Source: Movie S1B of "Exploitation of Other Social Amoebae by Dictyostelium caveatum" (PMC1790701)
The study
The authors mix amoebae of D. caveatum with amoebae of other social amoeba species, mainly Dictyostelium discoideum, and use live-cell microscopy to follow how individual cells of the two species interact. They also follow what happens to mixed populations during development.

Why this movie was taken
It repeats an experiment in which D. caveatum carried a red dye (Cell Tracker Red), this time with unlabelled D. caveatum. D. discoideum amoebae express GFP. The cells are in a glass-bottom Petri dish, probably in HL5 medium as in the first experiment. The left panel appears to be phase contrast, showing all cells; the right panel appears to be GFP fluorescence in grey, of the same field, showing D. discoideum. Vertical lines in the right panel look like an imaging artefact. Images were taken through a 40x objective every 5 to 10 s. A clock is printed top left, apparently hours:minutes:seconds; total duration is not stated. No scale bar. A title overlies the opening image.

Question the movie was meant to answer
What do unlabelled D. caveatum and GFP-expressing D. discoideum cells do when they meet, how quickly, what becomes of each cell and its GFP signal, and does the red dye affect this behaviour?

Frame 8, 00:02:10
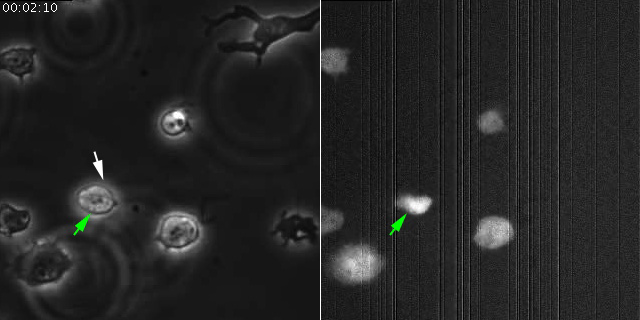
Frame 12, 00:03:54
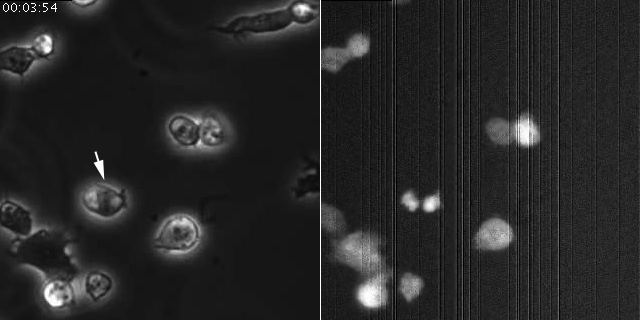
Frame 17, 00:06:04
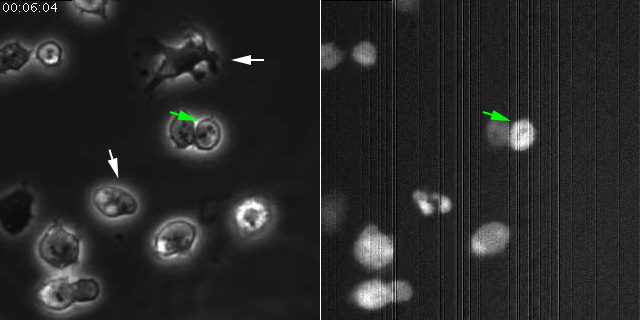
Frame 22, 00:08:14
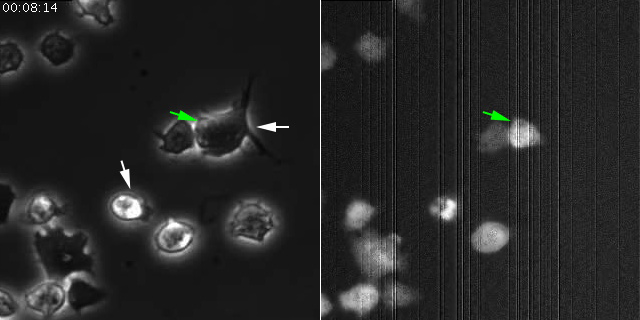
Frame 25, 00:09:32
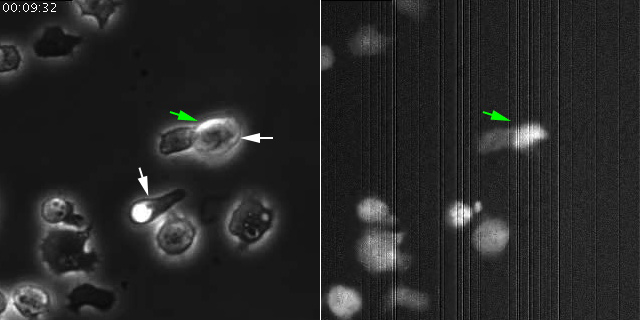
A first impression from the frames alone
Escape about nine minutes after apparent engulfment: the cup may never have closed, or a closed vacuole may have opened. Seen: by 00:02:10 one smooth outline surrounds predator and prey, yet from 00:11:16 a prey piece emerges on a narrow neck. Inferred: either the phagocytic cup stayed open unseen, or a closed vacuole fused with or tore through the surface, a release that would resemble vomocytosis. If the prey pushed its own way out, the pinching is a tug-of-war rather than simple digestion. Phase contrast cannot resolve the membranes.

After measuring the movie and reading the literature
Half-eaten amoeba crawls out after nine minutes
In one of three followed meals, a prey amoeba that looked fully swallowed by a predatory amoeba put a living piece of itself back outside about nine minutes later, probably because the predator's feeding cup had never fully sealed, although the movie cannot show the membranes.

No movie here carries an outside dye or membrane marker, so whether the feeding cup sealed cannot be tested directly, and this is one event: release was seen in 1 of 3 apparently complete meals followed. The file's second half repeats the first.

A D. caveatum amoeba meets a small, bright D. discoideum cell and by frame 8 a nearly smooth outline surrounds both. Nine minutes later, at frame 29, a GFP-bright knob stands off the predator on a narrow neck. It grows a dark foot, slides down, and between about 15:10 and 16:28 separates and crawls. The first reader's observation is right.

The movie leans towards a cup that never closed. A prey tail is outside at frame 7. At frames 11-13 thin spikes leave the predator's right edge; with the panels aligned they carry GFP, at 22-29 against 4-10 in predator protrusions without prey. Against blur from the adjacent bright piece, the spikes pass at frames 11 and 12 but not at 13. At emergence, GFP between knob and retained meal exceeds a blur estimate at four of six frames and fails at two. This suggests, without proving, one body being cut in two. The knob is about a quarter to a third of the meal. In the same field a second predator half-wraps a dim cell for minutes with a visibly open cup and lets it go, so prolonged open cups do occur; its bright prey stayed inside. The meal scored in S1A released nothing in sampled frames.

Other readings survive. The spikes are on the right and the knob leaves on the left. The outline looks closed at frames 14-18 and 23-27. When the knob empties, a GFP-free predator edge remains, as if prey had left a pocket. GFP persistence does not help, since the S1A meal kept its GFP for about 14 minutes. The lobe may also have lain partly above or below the predator.

The authors already describe the outcome: 'not completely ingested, a small remaining piece of cell crawls', called nibbling. Figure 1 shows a complete meal only. Stalling at a neck, severing or releasing is known in D. discoideum eating budded yeast. What remains new is the delay and route. I put incomplete closure with constriction at about 68 per cent and a reopened vacuole at about 15 per cent. Whether the prey pulled itself out is untested. Outside dye during feeding, with three-dimensional membrane imaging, would decide.

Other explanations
1. A sealed vacuole reopened at the surface (vomocytosis-like): about 15 per cent. For: outline looks closed for minutes; exit from a pocket on the opposite side to the spikes. Against: spikes at frames 11-12; probable neck continuity. GFP persistence cannot decide: it did not fall here over frames 4-24, but the S1A meal also kept its GFP (34,100 to 34,100 over frames 60-82, about 14 min).
2. The lobe lay partly above or below the predator, hidden by projection and focus: about 16 per cent. For: left lobe out of focus at frames 9-10 and 27-28. Against: one outline encloses it in phase. This too would mean no full closure.
3. The piece comes from another D. discoideum cell: under 1 per cent. The neighbour lies on the other side and the knob is followed frame by frame.

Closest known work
Nearest: PMC1790701 (opened), the same event reported as partial ingestion. Left as new: only the timing and route (apparent engulfment, spikes, emergence on a neck at 9 min).
PMC3022777 (opened passages): D. discoideum stalls at the neck of budded yeast, applies force there, and severs, or releases the particle. Same choices; different phagocyte, nonmotile particle.
PMC8616307 (opened passages): review listing D. caveatum trogocytosis of D. discoideum, and a tunnel to a not-yet-closed trogosome in Entamoeba. Same kind; small bites in another genus.
PMC5900056 (opened passages): Cryptococcus leaves D. discoideum by WASH-dependent exocytosis or vomocytosis; constitutive exocytosis follows a phase at 40-60 min; whole yeast, not a cut lobe.
PMC3430864 (not opened; listing): Candida expulsion and partial engulfment in macrophages. Waddell and Vogel 1985, cited in a check, was not available.

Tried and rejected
GFP loss as a sealing test: rejected, since the S1A meal also keeps its GFP for about 14 min. Late GFP fall in the predator (36,000 at frame 30 to 7,800 at frame 58) against a flat remnant: confounded by thresholding, focus and scattered small pieces, and later than the release. First overlay without registration misplaced GFP; redone with a 4 px shift. Sums at frames 25-26 and 31-34 in a check include the neighbour and were not used. Spike blur control: passes at frames 11-12, fails at 13, insensitive at 7. Neck profiles: pass at 4 of 6 frames. Literature searches found no other amoeba-on-amoeba escape in the openly licensed set.

